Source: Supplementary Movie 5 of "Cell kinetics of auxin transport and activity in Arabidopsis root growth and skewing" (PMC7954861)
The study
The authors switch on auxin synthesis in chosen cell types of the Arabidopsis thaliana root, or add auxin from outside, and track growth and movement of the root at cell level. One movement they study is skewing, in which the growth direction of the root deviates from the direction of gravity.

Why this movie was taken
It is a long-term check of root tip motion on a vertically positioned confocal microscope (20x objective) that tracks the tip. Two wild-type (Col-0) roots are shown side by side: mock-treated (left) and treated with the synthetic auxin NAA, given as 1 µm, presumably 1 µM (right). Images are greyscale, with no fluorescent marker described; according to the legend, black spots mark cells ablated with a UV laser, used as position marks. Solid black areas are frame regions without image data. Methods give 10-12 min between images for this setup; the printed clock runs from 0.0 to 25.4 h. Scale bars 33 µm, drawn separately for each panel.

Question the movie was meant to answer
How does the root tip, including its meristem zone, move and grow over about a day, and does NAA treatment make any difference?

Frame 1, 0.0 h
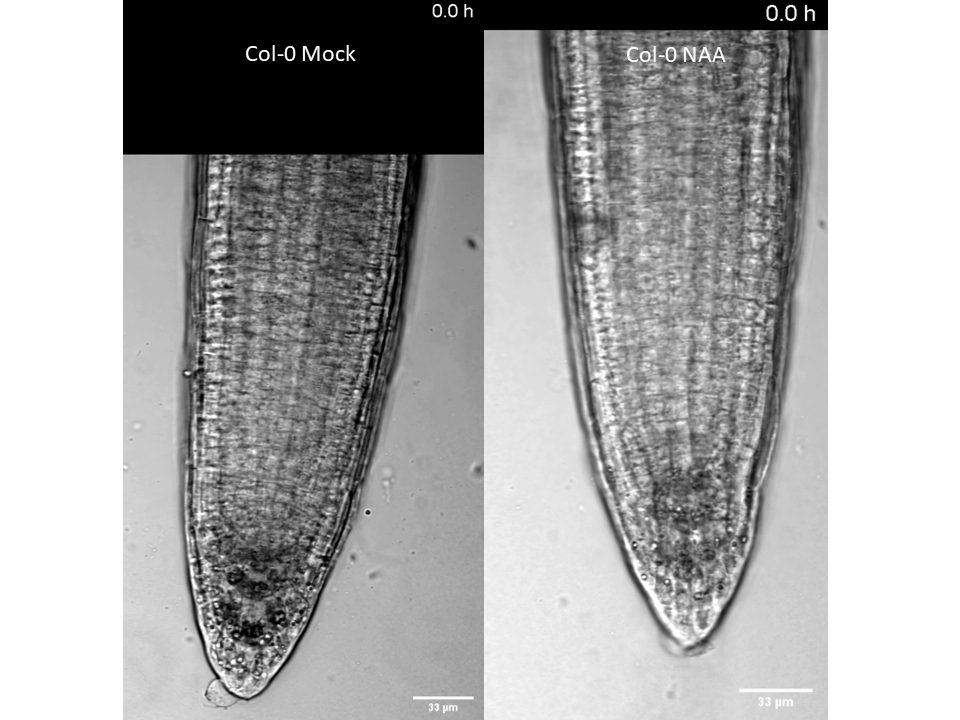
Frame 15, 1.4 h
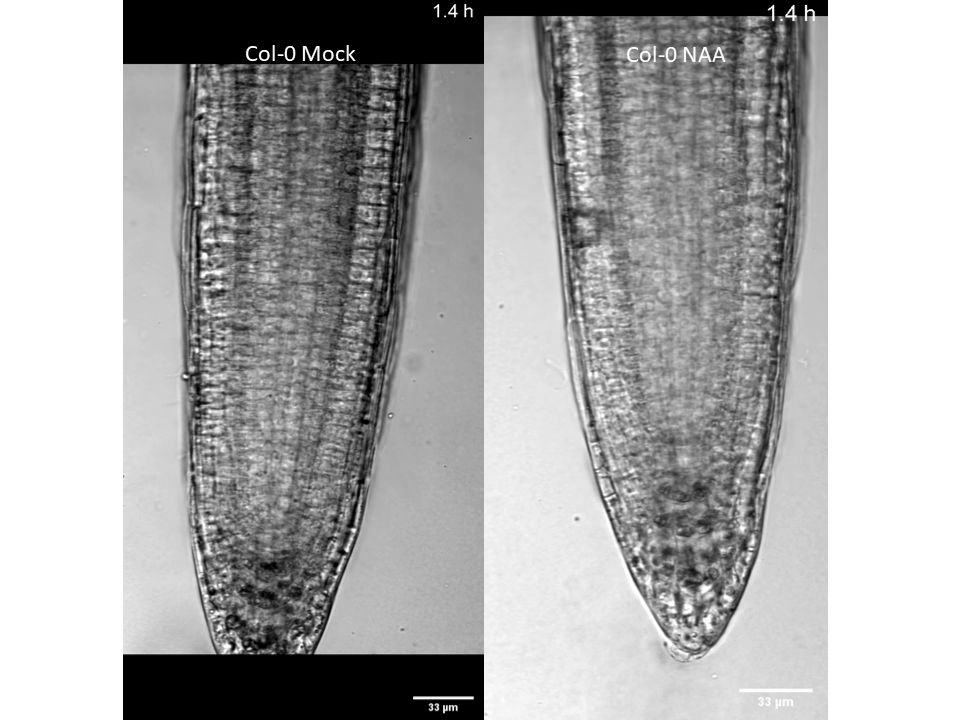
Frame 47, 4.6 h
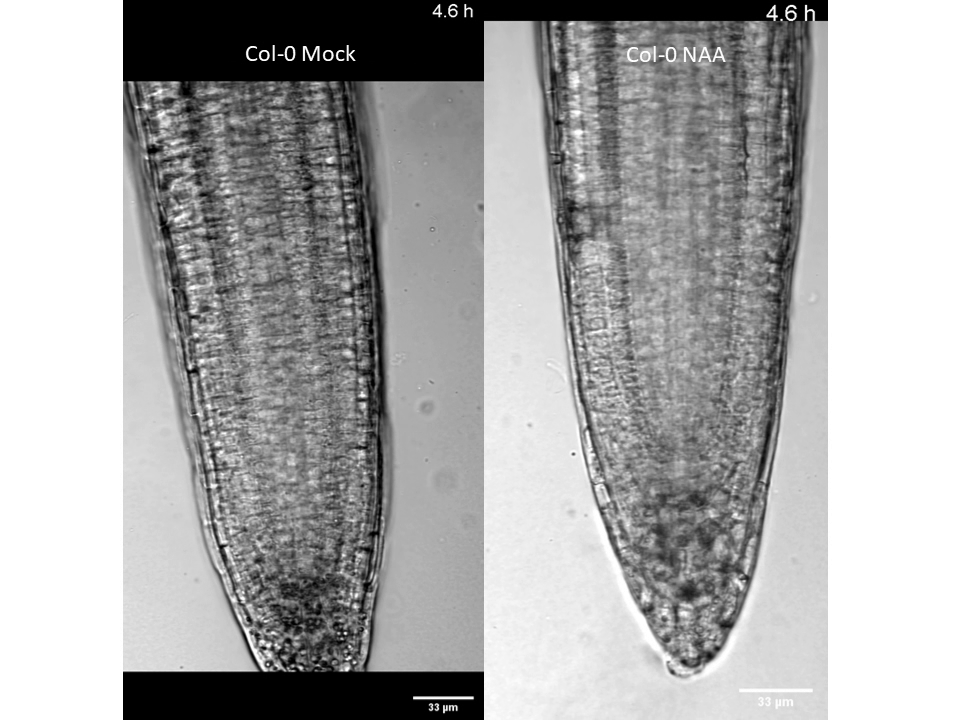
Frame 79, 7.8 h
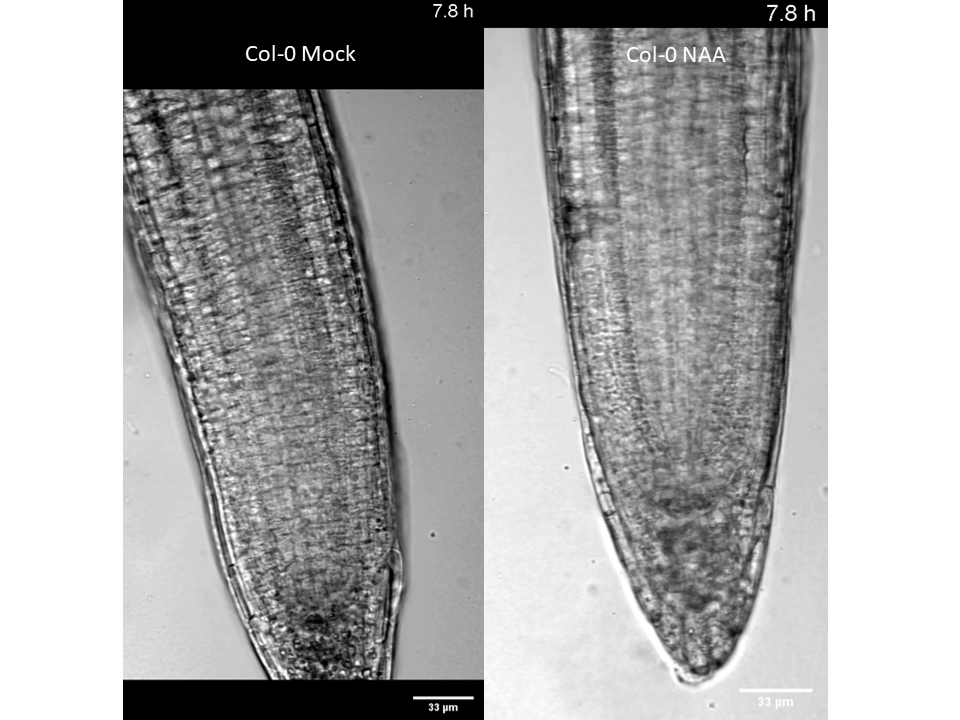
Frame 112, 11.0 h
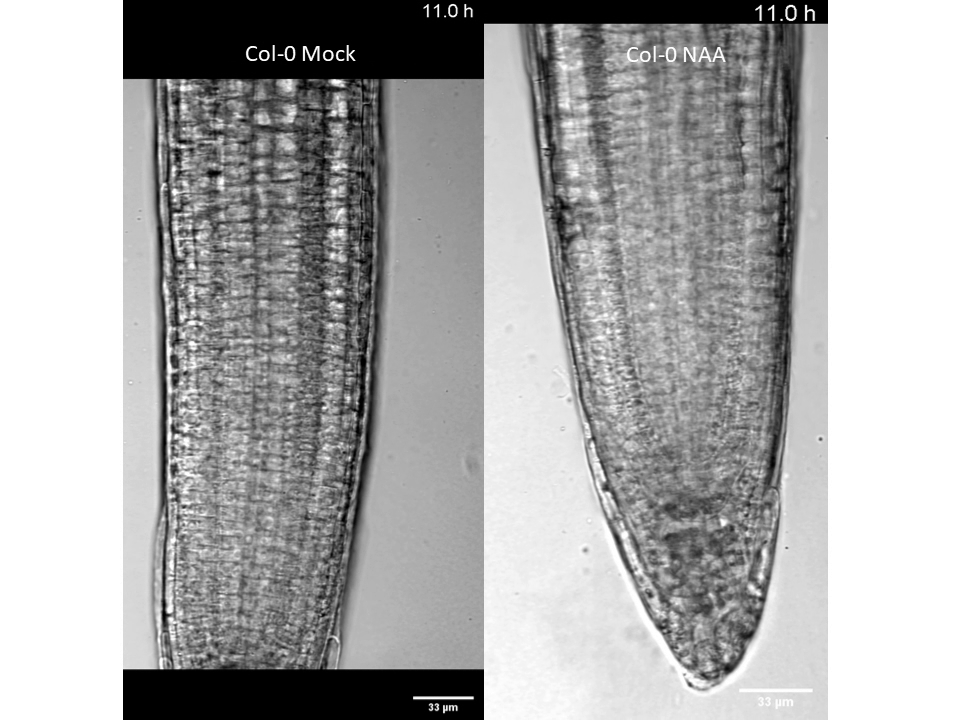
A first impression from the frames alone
The first swing comes with axial rotation; the second, similar swing comes without it. Seen: until about 6.5 h two sets of mock files cross the root in opposite directions. They then stop, close to when the lean peaks near 15°. A later swing to about 12° on the same side shows no file crossing. Established: skewing in Arabidopsis often goes with twisted cell files. Inference: rotation and sideways bending may be separable, with a twist or rolling episode driving or accompanying the first swing and untwisted unequal flank growth driving the second. Release of strain left from mounting is a plain alternative for the early rotation.

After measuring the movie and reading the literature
Root swings with, then without, axial rotation
In one untreated Arabidopsis root, the tip turned about its own long axis for the first seven hours or so while it swung to one side, then stopped turning and went on to swing back and to the same side again with almost no turning.

Does a root tip have to turn about its own axis in order to swing sideways? This movie suggests not, in one mock root. Its cause is untested: flank growth was not measured and no depth data are available.

The root swings from about -9° to +13.5° by 7.2 h, returns to -2.5° by 12-13 h, then leans to +8.4° by 16.8 h. The second swing is half the first. I straightened the root and plotted its transverse profile over time. Files sweep both ways until about 6.7 h, then run parallel, as front and back faces of a turning cylinder would. At 5-6.2 h the dominant set moves at about 10°/h in all four bands; earlier the speeds are less uniform. In 2 of 2 later lean changes the files are nearly fixed: -1 to +2°/h in the return, 0 to -1°/h in the second swing. Injected rotation of 4°/h would have been seen, 2°/h would not. Individual cell patterns persist over an hour in most of the second swing and are lost in the first, so a focal shift does not explain it; the match weakens again at 17.4-18 h. The NAA root shows no crossing.

Two other mock roots were opened. Both rotate early and stop: ablation marks in Movie 4 pass each other and reach opposite sides by about 14 h, and in Movie 7 one mark crosses the whole root, with crossing over at about 11 h. Bending after the stop repeats in one of them, clearly only over about 5° (12-13.6 h). In Movie 4, about 35° of lean change falls within rotation, which counts against separability as a rule. Rotation was already on at time zero in 3 of 3, so its start was never seen.

The main rival is that the first swing was partly a fixed bend seen from changing angles as the root turned; both end near 7 h. Mounting strain cannot be excluded, but rotation sped up in the first hours rather than fading. In Movie 7 the tracked tissue leaves the meristem, which could end rotation there; in Movie 5 all bands stop while the cap is partly in view.

The source paper already reports the rotation, which it calls skewing, and its absence in NAA. I found no mention there of the stop or of swings without rotation. Other papers opened show twist and skew rising together at endpoints. Since bending without twist is established for gravitropism, what is left as new is modest: one root, with partial support from a second, in which one word covers two motions.

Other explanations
1) Projection (untested, 25%): the first 'swing' is partly a fixed bend turned about the root axis. For: lean rate peaks (5.3-5.7°/h) during rotation and both stop near 7 h. Against: needs out-of-plane tilt near 3 h, yet tip and meristem look in focus then; weak, as no z data exist. Later bends would still be rotation-free.
2) Release of mounting strain (15%, not testable here). For: rotation is on at time zero in 3 of 3 mock roots and its onset is never seen. Against: speed rises from about 4°/h to about 10°/h and holds to 6 h instead of fading, and it lasts to about 11 and 14-16 h in Movies 7 and 4. NAA roots do not rotate but also grow little, so they are a weak control.
3) Rotation hidden by focal plane in the second swing (<5% up to about 17 h): against, cell patterns persist and 4°/h injected would be seen. Less secure at 17.4-18 h.
4) Tissue left the twisting zone, since the frame follows tissue (10% in Movie 5; serious in Movie 7). Against in Movie 5: all four bands stop together while the cap is partly in view.
5) Registration or edge-fit artefact (<3%): files move both ways at once, and NAA kymographs are flat. The slant-stack itself was not run on NAA.

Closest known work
Nearest: PMC7954861 (source, opened): same movie; reports meristem rotation as skewing. Left as new: the stop at about 7 h and two later lean changes without rotation, in one root.
PMC11579438 (opened in part): phosphate raises cell file rotation and skewing together; endpoint angles in the elongation zone.
PMC6563046 (opened in part): kai2/max2 raise skewing and cell file rotation together; endpoint counts.
PMC5286820 (opened, keyword hits only): cites Okada & Shimura 1990, reversible root tip rotation, which I did not open; it may already show rotation switching with waving.
PMC5498147 (opened in part): vertical TipTracker microscope; roots grow between glass and agar; no axial root rotation in the passages found.
PMC3533921 (opened; no keyword hit); PMC5387210, PMC8153425 (abstracts only): waving, skewing, circumnutation.
Established knowledge, not opened: gravitropic bending needs no file twist.

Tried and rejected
Lag-correlation of kymographs: failed during fast crossing because two opposed sets cancel; replaced by slant-stack with injected controls. Velocity-spectrum medians: biased upward by the 5°/h cut-off. Patch matching without straightening: confounded by lean; redone.
Movie 4: lean read from registration border angle, 27° at 0 h, 36.5° at frame 55, 1.8° at frame 169, then no value; my earlier wording that lean and rotation end together went too far. 
Movie 7: edge-fit jumps at about 8.5-10 h and 18-19 h; pattern match over 1 h is 0.34-0.40 before 10.5 h, 0.56-0.68 at 12-13.8 h, but only 0.42-0.54 after 14.4 h, with slow file drift in the top band at 15-17 h. So rotation-free bending there is claimed only for 12-13.6 h, not up to 18 h.

